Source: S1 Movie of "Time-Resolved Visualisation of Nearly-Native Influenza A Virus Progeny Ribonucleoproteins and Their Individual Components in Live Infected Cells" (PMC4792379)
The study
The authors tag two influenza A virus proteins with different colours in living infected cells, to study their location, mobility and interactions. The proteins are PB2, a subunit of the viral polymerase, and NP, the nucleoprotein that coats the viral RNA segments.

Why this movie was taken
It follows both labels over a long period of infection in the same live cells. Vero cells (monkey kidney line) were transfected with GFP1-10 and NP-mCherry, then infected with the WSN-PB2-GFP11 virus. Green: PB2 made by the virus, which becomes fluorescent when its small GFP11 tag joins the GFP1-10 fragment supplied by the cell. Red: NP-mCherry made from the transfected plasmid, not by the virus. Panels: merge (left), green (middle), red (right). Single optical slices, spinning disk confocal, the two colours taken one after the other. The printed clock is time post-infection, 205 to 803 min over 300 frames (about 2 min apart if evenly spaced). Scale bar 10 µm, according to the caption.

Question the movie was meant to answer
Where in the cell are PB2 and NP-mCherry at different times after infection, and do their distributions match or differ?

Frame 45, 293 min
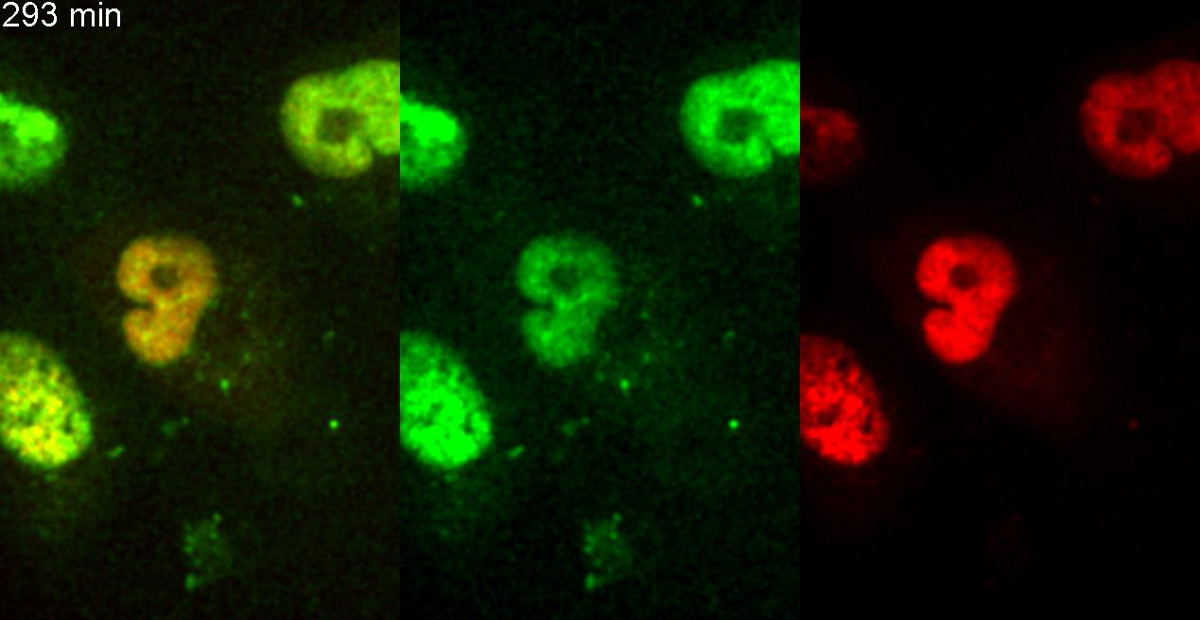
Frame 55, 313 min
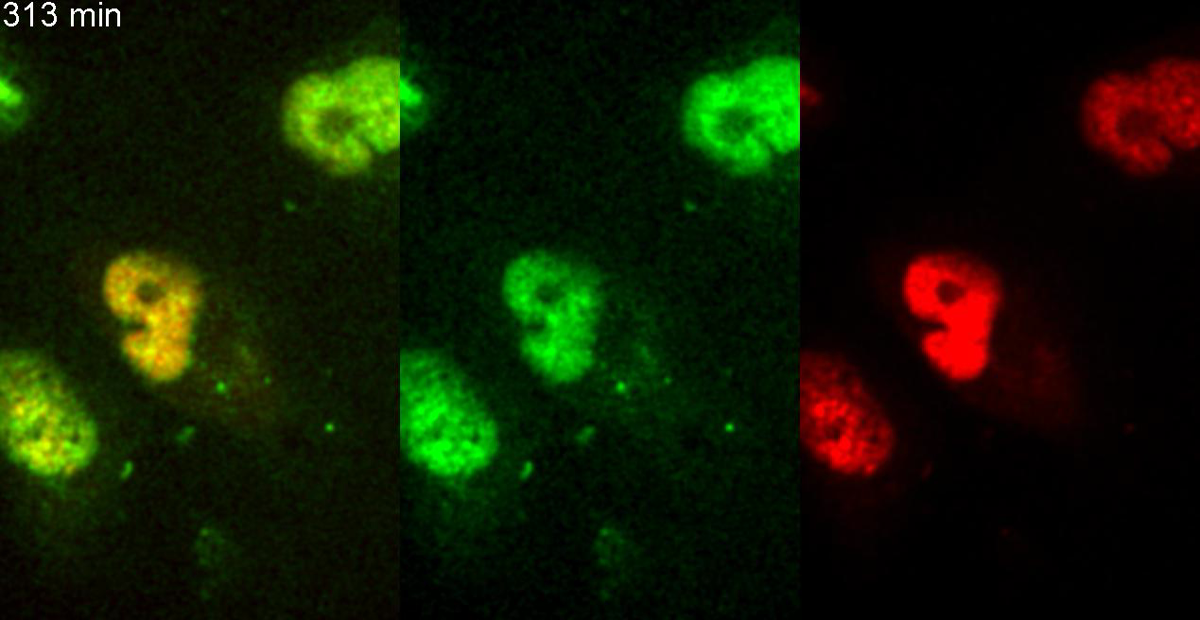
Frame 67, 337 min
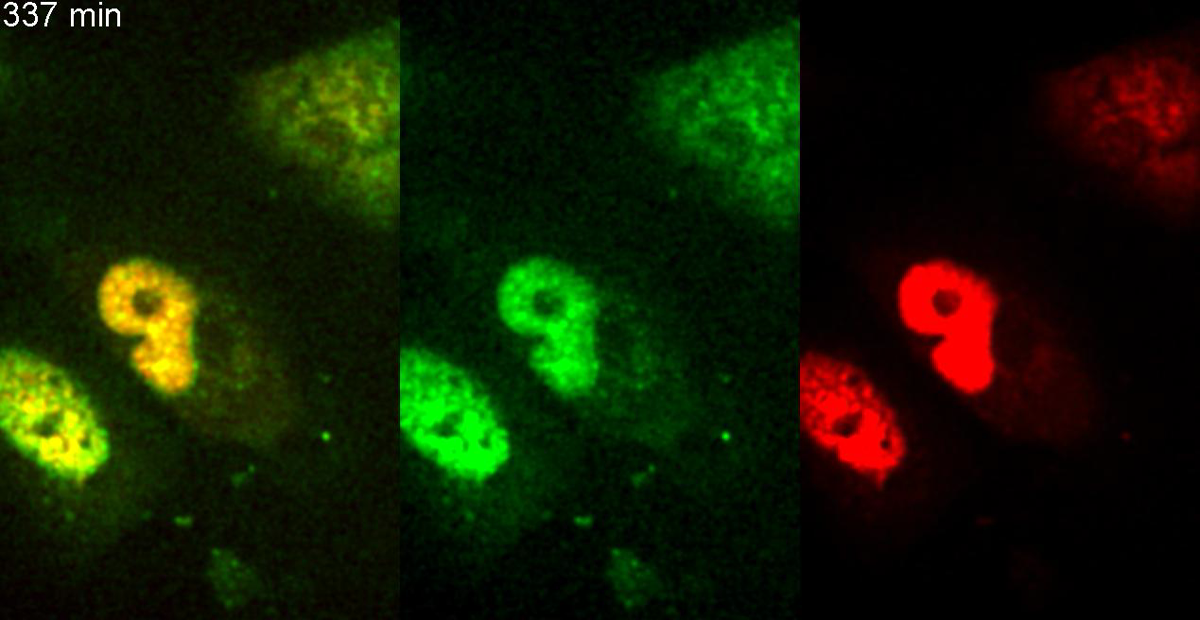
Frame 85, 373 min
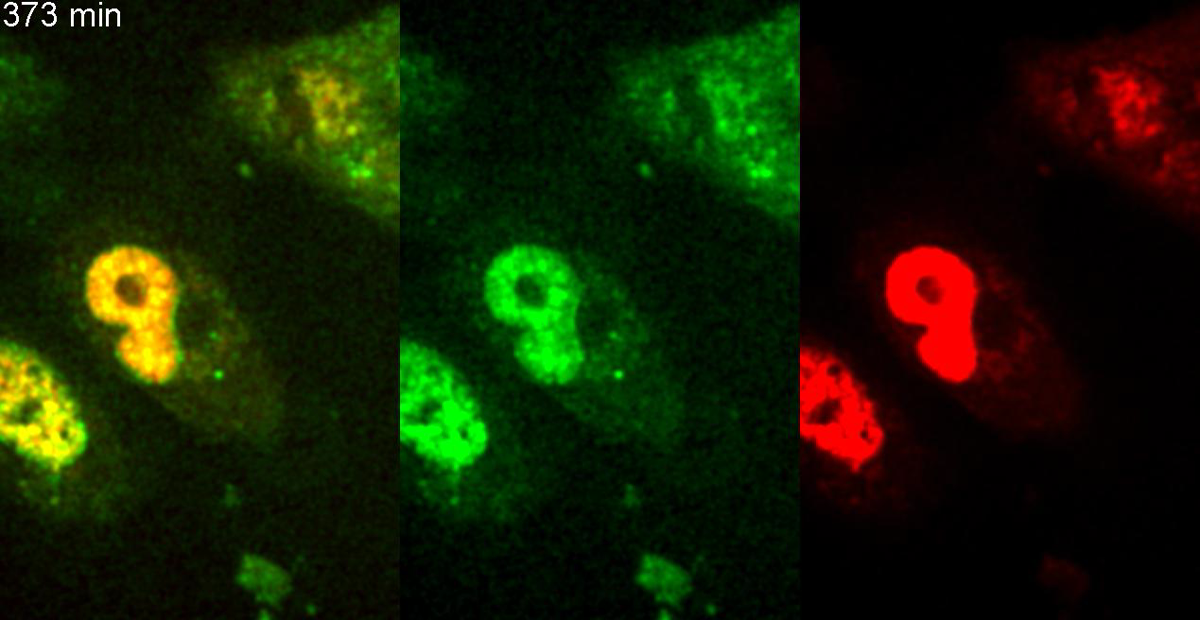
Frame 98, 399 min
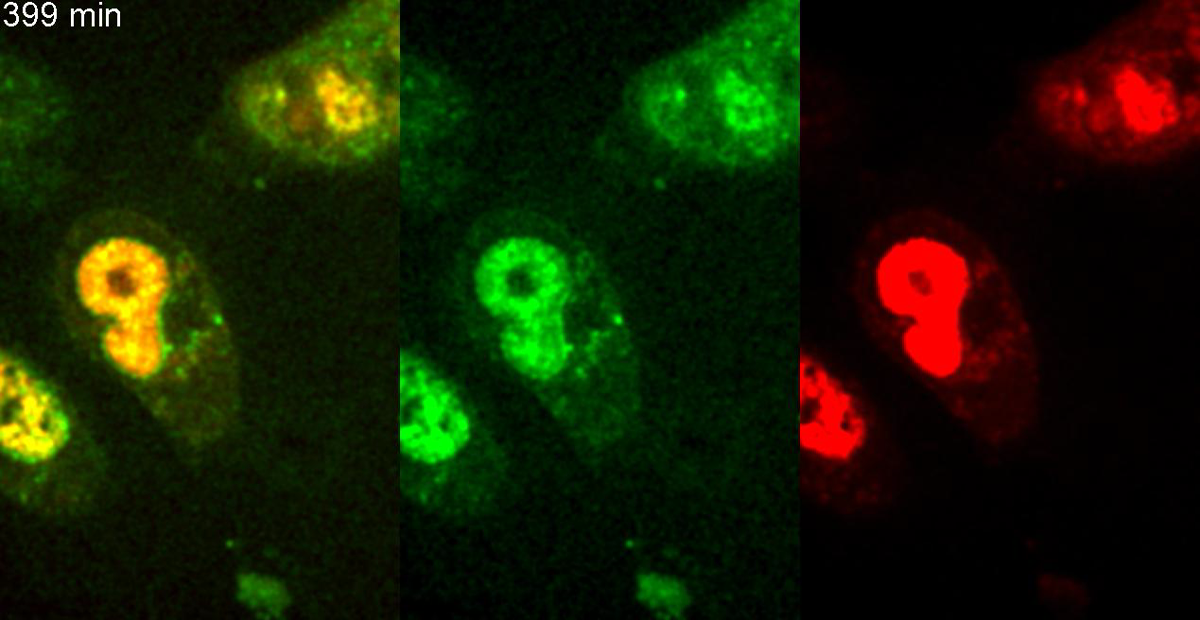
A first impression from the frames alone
Both viral proteins leave the nucleus within minutes, but the cell stays spread and intact. Frames: the nucleus is sharp-edged with a clear nucleolus at 329 min. By 333-337 min PB2 and NP-mCherry fill a broad tapered cell area, while neighbouring nuclei stay sharp. The cell keeps its outline and both proteins for more than 30 min. Knowledge: CRM1 export of vRNPs is gradual and selective, so a four-minute loss of both tagged proteins points to failure of the nuclear barrier. Inference: candidates are nuclear envelope rupture, caspase-dependent pore widening, or mitotic envelope breakdown in an infected cell. This was the cell gaining PB2 fastest, so viral load could be involved. One cell only.

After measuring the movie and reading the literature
One infected cell's nucleus suddenly opens, possibly in mitosis
In one of four influenza-infected cells measured, the nucleus lost its boundary within about four minutes and both tagged proteins flooded the cell, after which a small red core condensed and refilled over the next hour, which fits an abnormal cell division better than virus export but is not proven.

What cannot be tested comes first: the movie has no DNA, envelope, spindle or caspase marker and no uninfected control, so the cause is inference from shape in one cell.

What is seen is solid. In 1 of 4 cells measured, the nuclear barrier failed abruptly. At 331 min the nucleus is sharp with a dark nucleolus; at 333 min part of it has emptied, and by 335-337 min both colours fill a tapered area. The outside/core ratio rose in one two-minute step from 0.17 to 0.49 for PB2 and from 0.10 to 0.33 for NP-mCherry. The same step measure gave about 0.40/0.30 for this cell and no more than 0.18/0.14 for the other three, two of which were drifting out of the field.

The first reader stopped at 373 min and described both proteins as leaving. NP does not all leave. The rest breaks into clumps, is briefly elongated at 345-347 min (axis ratio up to 2.35), and compacts to about 0.4 of the original area. From about 370 min NP builds up there again, from about 190-300k to about 1,040k summed units by 427 min, a lower limit because of saturation. A rounded side body fills and joins it.

Loss of the barrier, fast loss of nucleolar contrast, clumps, a brief bar and a refilled misshapen nucleus within about an hour fit mitosis with NP on chromatin and abnormal exit. I put this at 55%. Against it: no stable plate, no clear rounding, no second daughter, and a faint nucleolar disc by eye for some minutes. Coarsening of the red texture beforehand turned out not to be specific, because the left nucleus did the same. Rupture with repair (20%) explains the uneven start but not the collapse. A death programme or mitotic catastrophe (20%) explains the small smooth core, the poor return of PB2 and the later rounding, but fits less well with 40 min of unchanged area and rising NP. Ordinary export is very unlikely. Viral load is not supported as a cause: the left nucleus was saturated in PB2 earlier without such an event.

The passages of the paper that were read do not mention the event; Fig 4 shows this cell afterwards without comment, so its cytoplasmic signal there should not be read as vRNP export. Fig 2 and S1 Fig show nothing like it. The nearest opened paper, PMC3164630, already shows NP and vRNPs on dense chromatin in fixed infected cells. What remains new is one live view of both proteins during barrier loss, not found in these searches. H2B and lamin B1 imaging in many infected and uninfected cells would decide.

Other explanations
Interphase envelope rupture with repair, about 20%. For: loss starts unevenly (lower-left empties while the upper-right lobe stays bright at 333 min), later refilling, faint disc persisting. Against: a ruptured nucleus usually keeps its outline and size; here it collapses into clumps and a smaller core. 
Death programme or mitotic catastrophe, about 20%. For: small, smooth, very bright final mass without a nucleolus, PB2 largely not regained (1.9-2.6 times cytoplasm against about 5 before), contraction by 421 min, rounding out of the focal plane after about 480 min. Against: about 40 min without shrinkage, no clear blebbing in this slice, NP signal keeps rising. 
Fast CRM1 export, about 3%. Against: about half the change in one interval, both colours, nuclear shape lost; the other cells show smaller changes. 
Focus or stage artefact, about 2%. 
High viral load as the cause: no support from n = 1. The left nucleus was already green-saturated in about half or more of its core in most frames from 253 to 293 min without such an event. Display brightness is not a calibrated viral load. The first reader's statement that this cell gained PB2 fastest was not tested.

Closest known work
Nearest opened: PMC3164630 (passages). Same: WSN, NP and vRNPs bound to dense chromatin and overlapping H2B. Differs: biochemical and fixed, interphase; no mitosis in the passages returned. What is left as new is only the live sight of influenza NP and PB2 through one sudden loss of the nuclear barrier. 
PMC2771073 (opened): live GFP-NP is slow in nuclei and NP-chromatin binding is cited; no envelope breakdown found. 
PMC7072679 (opened): H9N2 moves lamins into the cytoplasm with pores intact and CRM1-dependent export; WSN did not; fixed cells, no sudden release. 
PMC3617187 (abstract opening only): caspase-3 activation linked to NP export. 
PMC2660980 (abstract opening only): DNA viruses tether genomes to mitotic chromosomes. 
Caspase-dependent pore enlargement by influenza virus is recalled from memory and was not retrieved, so it is only a lead. Searches on influenza with mitosis, micronuclei or live division gave no match.

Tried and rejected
Focus, splice, bleaching: rejected by neighbours; no duplicate frames in f50-89. 
Red texture as a sign of prophase: rejected, the left nucleus coarsens as much without an event, and the centre nucleus was often saturated. 
A stable metaphase plate: not supported, the bar peaks at 345-347 min only. 
A second event in the left cell at about 570-675 min: slow dimming by eye; no step there in the four-cell measure, which ends at f200 (603 min), so later frames are by eye only. 
Which colour leaves first: not claimed, colours were taken one after another and green saturates. 
Nuclear/cytoplasm ratio after about 397 min: flattened by saturation; the highest-percentile red ratio even falls from 4.1 to about 2.8, so refilling rests on summed red and area.

